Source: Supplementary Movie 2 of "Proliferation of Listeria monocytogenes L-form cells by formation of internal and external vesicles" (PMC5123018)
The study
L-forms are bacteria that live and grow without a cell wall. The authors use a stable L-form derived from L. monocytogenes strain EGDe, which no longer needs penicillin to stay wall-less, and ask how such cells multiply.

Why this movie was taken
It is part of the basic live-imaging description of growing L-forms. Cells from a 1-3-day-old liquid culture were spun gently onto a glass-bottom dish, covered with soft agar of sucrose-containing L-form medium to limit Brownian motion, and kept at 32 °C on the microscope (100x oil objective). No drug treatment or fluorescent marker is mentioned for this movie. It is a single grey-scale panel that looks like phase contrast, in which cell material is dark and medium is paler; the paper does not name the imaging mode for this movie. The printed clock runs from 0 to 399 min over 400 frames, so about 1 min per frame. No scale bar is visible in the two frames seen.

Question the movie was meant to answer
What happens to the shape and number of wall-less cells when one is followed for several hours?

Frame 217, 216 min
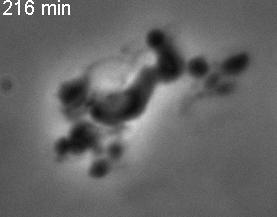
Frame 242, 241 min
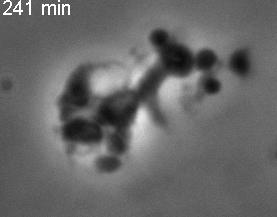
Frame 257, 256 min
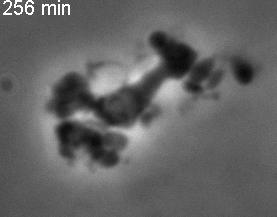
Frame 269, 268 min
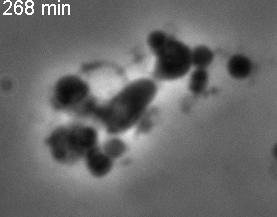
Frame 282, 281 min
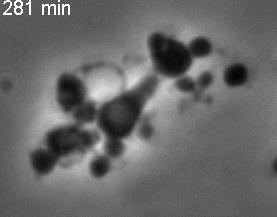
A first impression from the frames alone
The central parent fades while its outlying lobes stay dense: a possible sacrificial mother. Seen: the lower parent is a dense tube at 205 min, has a pale centre from about 216 min, is broadly grey by 320-342 min, has a dense crescent on one side at 353-357 min, and is reduced to pale patches at 388 min with a smaller grey body at 399 min. The upper lobe stays very dark throughout. Inference: the L-form may partition dense cytoplasm outward into lobes and leave a dilute membrane-rich remnant at its site of origin. This would be strongly unequal inheritance without a division plane. Alternatives are an enlarging internal vesicle that displaces cytoplasm, flattening, leakage or loss of focus.

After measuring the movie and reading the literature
Middle of a dividing wall-less bacterium turns pale
In one wall-less Listeria cell (1 of 5 scored parent cells) filmed while breaking into pieces, the middle piece turns pale for good over about half an hour, after its link to the dark piece has narrowed to a thread; the cause cannot be told from this movie, and a mother handing its contents outward is not shown.

The tests that would settle the cause (membrane, cytosol, DNA and permeability dyes, or quantitative phase) cannot be run on this movie. What follows is seen in one cell.

A wall-less Listeria cell sends out protrusions and falls apart into beads. The finding says its central part fades while outlying parts stay dense, and reads this as a mother passing cytoplasm outward.

The fading is real. The darkest disc in the central body holds near 0.35 of background until about 310 min, rises to 0.66 by 340-349 min and stays near 0.6; the upper lobe stays at 0.15-0.20. A fit centres the change at 319 min over about 28 min. Drift and global focus do not explain it, though fixed debris weakens slightly at the same time.

The details need correcting. The pale centre at 216-224 min comes and goes. The pattern is not centre against periphery: the upper lobe is the other end of the same original body, the bead cut from the centre at 316-336 min is grey too, and left lobes lose their darkest pixels late on, although their summed darkness does not fall.

The order of events weakens the export idea. The neck is a thin thread by about 260 min, 50 min before the main fade. The upper and left regions do gain summed darkness while the centre loses it, as export would predict, but the cluster grows and phase contrast cannot be summed as mass. The paper shows that strands can carry cytosol, so export is unproven, not excluded.

Other cells show no rule: lasting fading in 1 of 5 scored parents, 0 of 4 outside this movie. In Movie 1 the grey remnant matches a bead of similar size; in Movie 3 one parent pales slightly and recovers, the other stays dark; in Movie 4 vesicles enlarge within a dark parent.

My leading reading is internal vesicles, break-up and partial loss of contents (45%), with thinning or local defocus next (30%) and export at 15%. Against my own reading: no vesicle membrane is seen, the pale spot is darker than medium, Movie 4's vesicles do not make the cytoplasm fade, and a texture measure did not show granular break-up. Apparent darkness also depends on width.

Fig. 1b shows the same grey centre, undiscussed; Fig. 6 models unequal random inheritance and mother burst. Parent cytoplasm depleted into daughters is already stated for Exiguobacterium protoplasts (PMC10963365). What remains is one Listeria example of unknown cause: low interest.

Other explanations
Flattening, thinning or moving out of the focal plane, about 30%. For: darkness depends strongly on width; the central metric fluctuates between 0.37 and 0.83 after 325 min; debris weakens slightly at the same time; one Movie 3 parent pales and recovers. Against: the outline is still broad by eye at 336-340 min, the centre is paler than other bodies of its width class, and the paleness lasts 60 min.
Outward export of dense cytoplasm (the finding's reading), about 15%. For: upper-box summed darkness rises 838 to 1003 between 290 and 360 min while central falls 494 to 75; left rises to 1327 at 350; the paper shows GFP passing strands. Against: the link is a thin thread from about 260 min; the bead made from the centre is grey; the cluster is growing anyway, and phase-contrast intensity is not additive, so no mass balance can be drawn; 0 of 4 other parents fade for good.
Sudden lysis alone, about 8%. For: uneven texture from about frame 343. Against: the gradual course.
Global focus, drift or display scaling, about 2%.

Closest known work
Nearest, opened: PMC10963365, Gram-positive Exiguobacterium protoplasts: 'due to the gradual transfer of cytoplasm from parent to daughter cells ... the cytoplasmic content of the EM-P parent cells gradually depleted', many hollow; also cytoplasm moving from the parent into external filaments, and lysis without daughter release. Same: the export-and-depletion idea itself. Differs: organism; the depletion sentence concerns daughters inside vesicles. What is left as new: only a single Listeria example, with export untested.
PMC5123018 (source, opened): same cell; PIVs, uneven content and mother burst in the model; fading not measured.
PMC3368840 (opened by passages): Listeria L-form mothers collapse and release internal daughter vesicles; no external lobes.
PMC9500057 (abstract only): L-forms take in medium by membrane invagination.
PMC7264237 (abstract only): vacuoles in enlarging bacterial protoplasts.

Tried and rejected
A fixed-box median is contaminated by moving neighbours and halo, so a moving darkest-disc metric was used too. Mass balance by summed darkness was tried and rejected: phase contrast is not additive, has halo, and the cluster grows. Small size as sole cause was tested with a width calibration: the neck bead is also slightly paler than its class (0.53 against about 0.4), and the central body more so (0.58). A steady fade from 216 min was rejected: the pale spot comes and goes. Central-first fading as a rule: 0 of 4 parents in Movies 1, 3 and 4. A texture measure meant to show granular break-up of the left lobes went the other way. Movies 5-7 (fluorescence, flow, bleaching) cannot test this and were not opened.

